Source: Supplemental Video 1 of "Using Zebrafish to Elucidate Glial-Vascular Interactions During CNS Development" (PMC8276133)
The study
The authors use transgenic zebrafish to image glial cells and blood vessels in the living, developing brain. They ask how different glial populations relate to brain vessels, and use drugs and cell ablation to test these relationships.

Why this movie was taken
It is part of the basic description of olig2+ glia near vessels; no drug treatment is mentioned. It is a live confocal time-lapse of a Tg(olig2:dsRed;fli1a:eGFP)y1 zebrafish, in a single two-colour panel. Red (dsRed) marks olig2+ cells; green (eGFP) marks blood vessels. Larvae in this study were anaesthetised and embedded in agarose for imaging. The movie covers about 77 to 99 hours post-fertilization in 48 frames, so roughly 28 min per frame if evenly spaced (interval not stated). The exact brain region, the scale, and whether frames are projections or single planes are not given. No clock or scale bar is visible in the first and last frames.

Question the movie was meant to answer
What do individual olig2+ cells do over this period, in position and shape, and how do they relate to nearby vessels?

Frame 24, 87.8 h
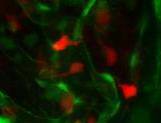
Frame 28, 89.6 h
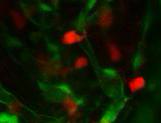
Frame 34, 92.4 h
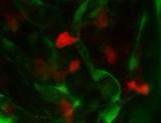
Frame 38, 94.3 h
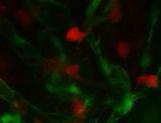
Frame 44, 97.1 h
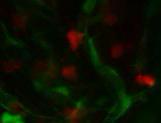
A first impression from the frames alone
Fast soma jump along a pre-formed process, leaving a tail that points to the old soma position. Seen: between consecutive frames at 92.4 and 92.9 h the soma disappears from its place near the vessel and a soma appears about one and a half widths away, along the process held since 87.3 h. At 92.9 h a thin tail points back to roughly where the old soma lay relative to the strongly labelled cell, and by 93.9-94.3 h it is going. Tail placement favours one translocating cell over replacement by a second cell in focus. Established: saltatory nuclear movement into a leading process is known in migrating neurons and glia. The contrast with hours of near immobility is striking.

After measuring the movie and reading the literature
Glial cell body hops along its own process
In a live zebrafish brain, one of six tracked red glial cell bodies stayed nearly still for hours beside a process, then shifted about one and a third cell widths along it between two frames, leaving a brief tail towards its old spot.

The test that would settle this, a z-stack or nuclear label showing one nucleus, cannot be run on this movie. What follows rests on one event in one of six tracked cells.

The event is real in the pixels. A red olig2+ soma near the central vessel stays nearly still for hours, and a process from it is clear from frame 23. Between frames 34 and 35 the soma vanishes and a soma appears along that process, 13.6 px or about 1.35 soma diameters away, and stays there. Step size alone would not convince: the field jitters, and one reference cell has a 15.8 px residual in a single step. Persistence does: the same detector finds 1 lasting shift in 39 intervals for this cell and 0 of 39 in each of the other five. The frame-35 tail ends about 2 px from the drift-corrected old soma position, not at its old pixel position, so it is not a compression ghost. It is gone by frames 36-37.

I read this as one cell moving its soma into a process already in place, at about 80% (inference). Several measurements weigh against it. Soma signal falls to 0.71 at the jump. Raw signal stays near 0.77 over frames 36-41; corrected for bleaching it is 0.86-1.02, depending on which neighbour is the standard. Only about half of the lost signal is regained in the first frame, and the soma is dimmer and broader. A blurred red neighbour lies at the far end of the process. A shift partly in depth would explain this, but so could one cell leaving focus as another enters, to which I give 14%. Against that exchange stand its timing, the tail, and a neighbour whose brightness does not fall beyond bleaching.

Nuclear movement, mechanism, cause and speed are untested; the speed is a lower bound. The claim covers this cell only, not olig2+ cells in general.

The source paper uses the movie for single-cell migration and process extension to vessels; the passages and figures I opened do not report this step. The behaviour is established elsewhere: mouse oligodendrocyte progenitors in explants extend a leading process, swell proximally and translocate the soma, and cultured progenitors move in a saltatory way. What is left as new is one probable example in a living zebrafish brain, unreplicated. Full stacks every 1-2 minutes with a nuclear reporter would decide it.

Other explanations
1. Two cells: one soma leaves the imaged depth while a neighbour comes into focus. About 14%. For: signal drop, first-frame loss/gain mismatch, broader soma, blurred neighbour at the destination, no z data. Against: exchange would have to fall in the same frame interval; tail reaches the old position; raw cloud brightness is 34-37 before and 30-36 in the three frames after, with no drop beyond bleaching.
2. Drift, tilt or refocusing. About 2%. For: whole-field jitter near 10 px, and one reference cell with a single-step residual of 15.8 px. Against: those reverse; 0 of 39 persistent events in each of five other cells.
3. Codec ghost or splice. Under 1%. Tail lies at the drift-corrected position, not the previous frame's pixels.
4. Death, engulfment or division. About 2%. One soma persists to frame 48; no fragments or second daughter seen.
5. Vessel or tissue pulling the cell. Under 2%. No matching shift in the tracked neighbours, nor in the central vessel by eye.

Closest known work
Nearest: PMC13542502 (opened in passages): mouse V-SVZ oligodendrocyte progenitors in explants show leading process extension, proximal swelling, then somal translocation, called saltatory. Same sequence; differs in species and explant setting. What is left as new: one probable example in a living zebrafish brain.

PMC3648797 (opened in passages): cultured oligodendrocyte progenitors move in a saltatory way, with frontal soma swelling before propulsion. Differs as culture with volume measurement.

PMC8473979 (opened in passages): olig2:egfp zebrafish spinal cord cells tracked by instantaneous velocity; soma jumps not described in those passages.

PMC4181976 (opened in passages): zebrafish progenitors extend transient processes at the motor exit point; step kinetics not described in those passages.

PMC7490296 (abstract only): neurons alternate leading-process extension and soma translocation.

Tsai 2016, cited by the source for progenitors on vessels, could not be read (id recalled from memory), so an in vivo precedent there is unchecked.

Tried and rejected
Whole-frame registration: red and green shifts disagree, so neighbour-based references were used. Distance to the nearest vessel by green threshold: erratic as green faded; leaving the vessel is not claimed as measured. Thresholded soma mass without background correction: looked conserved but included the blurred cloud. Recovery to 90-100% using U+D+L as standard: depends on the standard, since U fades fast; replaced by the range over several standards and the raw value. Step size alone as evidence: rejected, since L reaches 15.8 px in the same fit. Slow soma dimming before the jump as cytoplasm flowing into the process: depth change equally possible. Frames 1-4 as an earlier jump: two overlapping red bodies, not separable.

